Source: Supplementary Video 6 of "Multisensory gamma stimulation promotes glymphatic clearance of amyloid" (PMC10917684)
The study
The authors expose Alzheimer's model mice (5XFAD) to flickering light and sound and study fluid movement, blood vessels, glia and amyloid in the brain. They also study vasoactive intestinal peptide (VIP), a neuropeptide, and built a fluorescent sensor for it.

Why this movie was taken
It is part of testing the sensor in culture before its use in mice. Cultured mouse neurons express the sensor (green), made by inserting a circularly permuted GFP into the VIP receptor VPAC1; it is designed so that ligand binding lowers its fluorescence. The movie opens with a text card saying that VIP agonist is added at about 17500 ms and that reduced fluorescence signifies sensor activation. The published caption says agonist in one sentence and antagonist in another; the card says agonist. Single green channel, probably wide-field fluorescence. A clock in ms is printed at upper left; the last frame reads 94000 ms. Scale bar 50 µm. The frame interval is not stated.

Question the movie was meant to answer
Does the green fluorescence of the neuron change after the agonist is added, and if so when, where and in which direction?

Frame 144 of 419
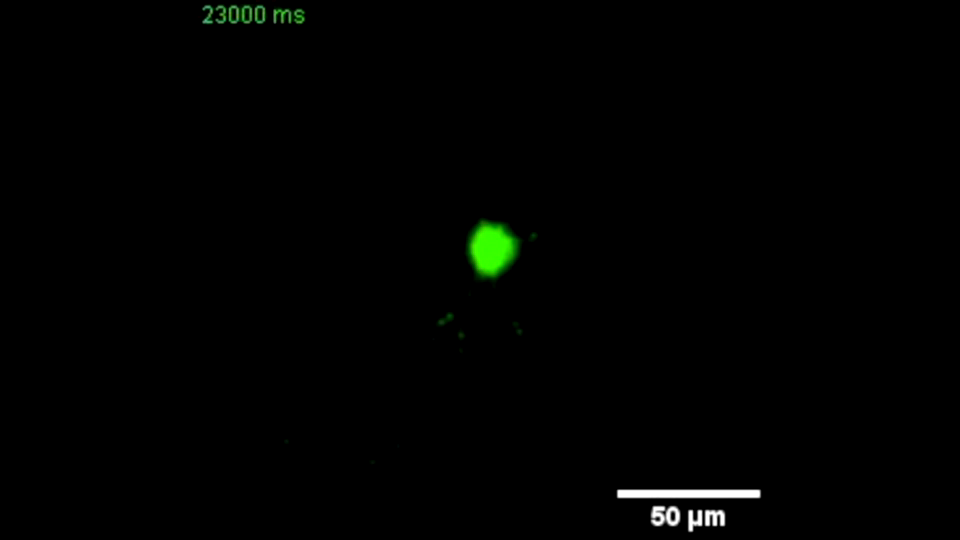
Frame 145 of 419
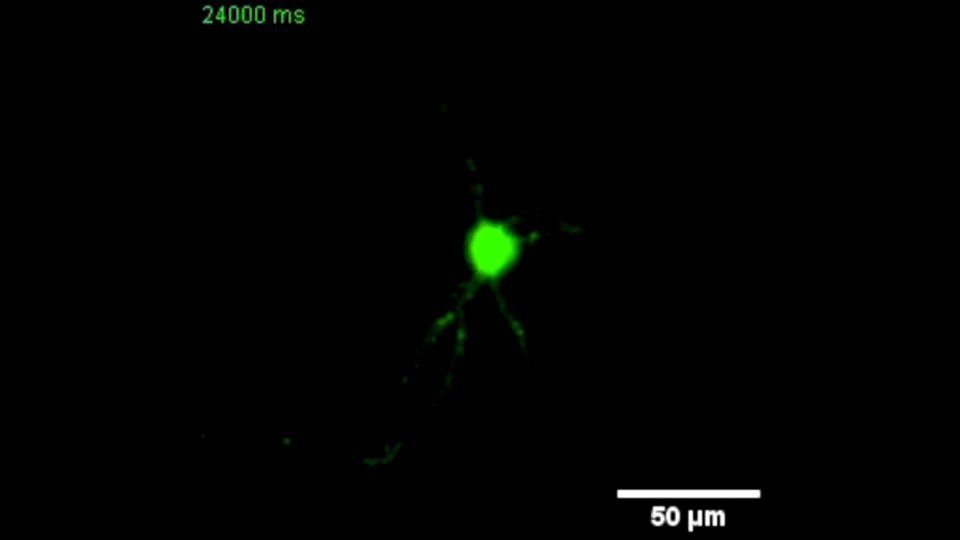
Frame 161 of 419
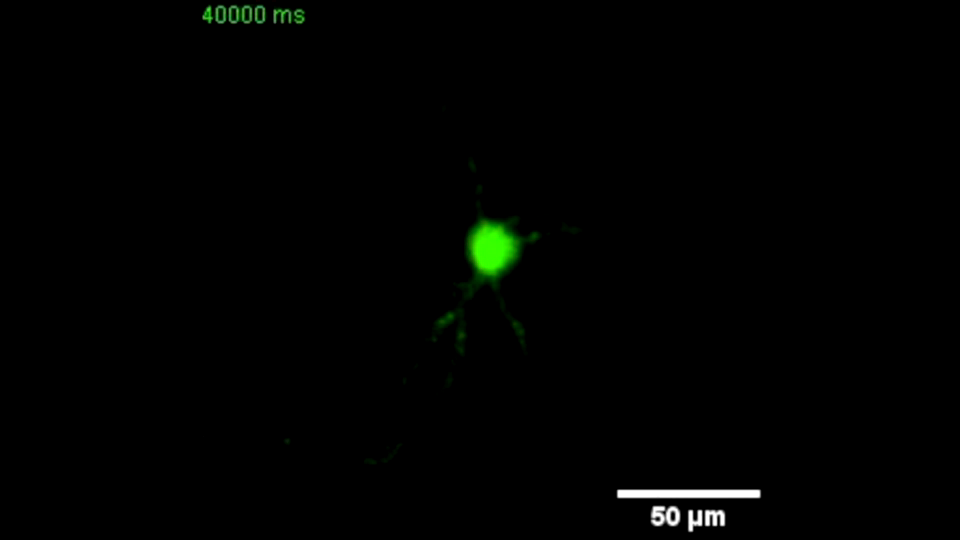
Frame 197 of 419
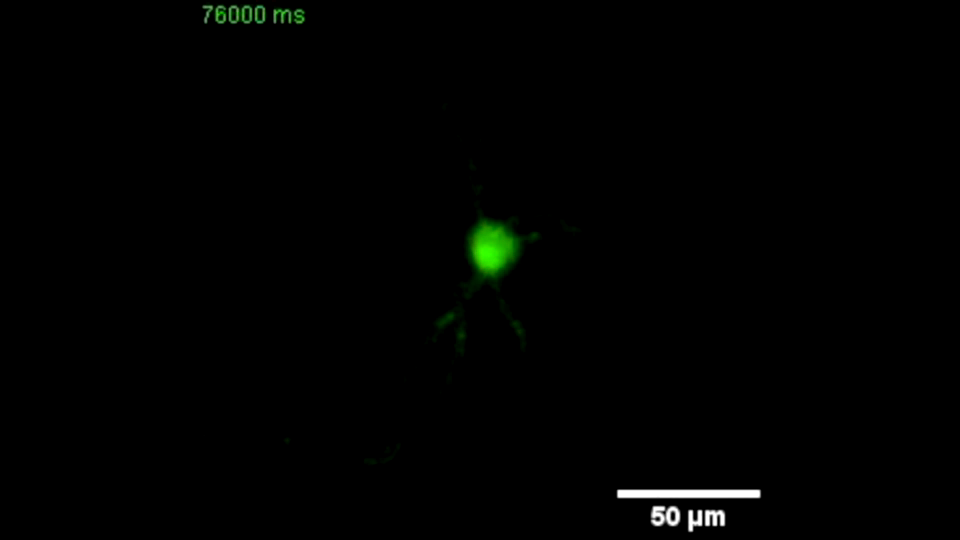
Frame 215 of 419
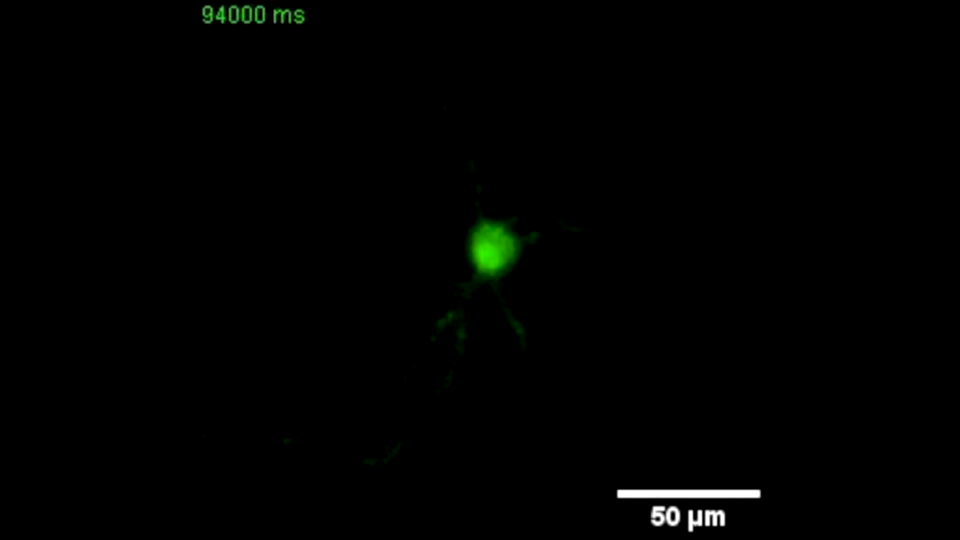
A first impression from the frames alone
Sensor-proportional dimming begins about 10-12 s after the stated addition and develops over tens of seconds. Seen: contrast between bright and dim parts barely changes for the first 28 s. It then falls on the soma rim to about 0.83 of baseline at 40000 ms and 0.55 at 94000 ms, and in neurites to just under 0.5 (values from the notes). A loss that scales with local sensor is what ligand-bound, dimmer VPAC1 sensor should give. Inference: slow peptide mixing is the simplest reason for the delay. Slow switching of the receptor-cpGFP is also possible, and so is a lamp or focus change. This is the best candidate for true activation, and it starts later than the visible drop at 18000 ms.

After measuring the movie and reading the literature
VIP sensor dimming is real and already plotted
In the one neuron filmed, the green sensor loses about half its brightness over one to two minutes after peptide is added, but the paper already plots this for the same cell, and most of the apparent 10-second delay probably arises because the title card gives an addition time about 6 s earlier than the paper's own graph.

What could not be tested comes first: there is one neuron, one addition, and no vehicle, antagonist or dead sensor in any movie. The dimming is seen; its cause is inferred.

The first reader said the drop at 18 s is not the sensor and that true dimming starts 10-12 s after the stated addition. I fitted each frame as gain times baseline plus offset. From 18 to 27 s the offset slides down, plunges for one frame at 23 s and recovers, while gain in all pixels stays at 0.98-1.03. Faint neurites vanish mainly because a falling pedestal pushes them below black. Gain then falls from 27.5 s (bootstrap 25.5-28.5 s), with a time constant near 28 s, to 0.47, and is flat from 150 to 298 s. The reader's contrast values are reproduced.

One measurement goes against a clean split. Neurites fitted alone are already at 0.94 by 24-27 s, and clipping explains only about 0.01 of that. Slight defocus, or an early start of the response, could explain the rest.

Controls: real frames with known gain and offset, clipped, return the right gain. Blurring gives a brighter halo and a core that stays too bright, unlike the movie. The plateau argues against bleaching. A lamp change cannot be excluded.

The paper already plots this. Extended Data Fig. 11h is visibly the same neuron, and 11j its trace, falling about 57% by 168 s. On that figure's own axis the arrow is at about 23 s, a small step follows at once, and the steep fall begins about 4 s later. The 23 s event in the movie fits the arrow, so I infer that the card's "~17500 ms" is early and most of the delay is a labelling matter. Curve matching alone leaves 3-4 s of slack either way.

Why the fall takes tens of seconds is open. Manual pipetting makes mixing plausible. Slow switching is equally possible: one HeLa variant is slow and two are fast. GRAB-VIP1.0 in another neuron, and PAClight1 in HEK cells, respond within seconds, but in other dishes.

Specificity needs caution: in HEK cells the VPAC1L sensor also dims about 27% with CCK-4s and SST-14, and the authors concede that similar peptides act on it.

Extended Data Fig. 12 and the Reporting Summary add nothing on this recording, and neither other movie opened shows the sensor. Verdict: confirmed in 1 of 1 neuron, receptor activation likely but untested, and already in the source paper.

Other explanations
Slow mixing, on top of activation (contributor, about 0.5): manual pipette addition could give the remaining 4 s and part of tau. Against it as the whole cause: GRAB-VIP1.0 in another neuron rises within seconds, but in another dish.
Slow sensor switching (about 0.5, not exclusive of mixing): HeLa variant 1 falls over about 100 s, variants 2 and 3 within seconds; in what I read the variant in this neuron is not stated.
Non-specific loss from pH, dilution or peptide (about 0.17 as main cause): for, the control peptides in Fig. 11d and no vehicle trace in neurons; against, the loss here is larger, though the cell type differs.
Lamp change (about 0.04): a proportional fall would look the same in one field; a smooth 2-minute exponential to a plateau makes it unlikely. Not excludable from this movie.
Defocus (about 0.02 as main cause): contradicted by the blur control. A 1-2 px blur would, however, lower neurite gain by 5-12% while leaving all-pixel gain at 0.97-0.99, so slight defocus could explain the early 3-5% neurite loss.
Bleaching (about 0.02): the fall speeds up at 27 s and stops after 150 s.
Clipping (about 0.01 for the gain): control negative. Pedestal shift is the main part of the 18 s and 23 s changes.

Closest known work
Nearest: PMC10917684 (opened; source paper), Extended Data Fig. 11h,j. Same cell and same dimming curve. Left as new: only the gain/offset separation and the time-label mismatch, which are reading notes rather than biology.
PMC11326774 (opened in passages): PAClight1_P78A, a related class-B1 receptor cpGFP sensor; brightens instead of dimming, tau on 1.15 s in HEK cells, about fourfold slower with an antagonist peptide.
PMC10262203 GLPLight1, PMC8831244 OxLight1, PMC11199706 NOPLight: not opened, search openings only.
The GRAB-VIP1.0 paper was not found by the search.

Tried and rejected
18 s drop as mainly activation: rejected for rim and all pixels; a 3-5% early neurite loss remains unexplained.
Bleaching: rejected by the plateau.
Clipping as cause of gain loss: rejected by noisy clipped control; my first control was noise-free and weak, now replaced.
Defocus as the main cause: rejected by blur control.
Regional order as a peptide front: fits too noisy to rank.
Aligning Fig. 11j by curve fit: loose, -4 to +4 s.
Late neurite plateau: too few unclipped pixels after about 120 s.

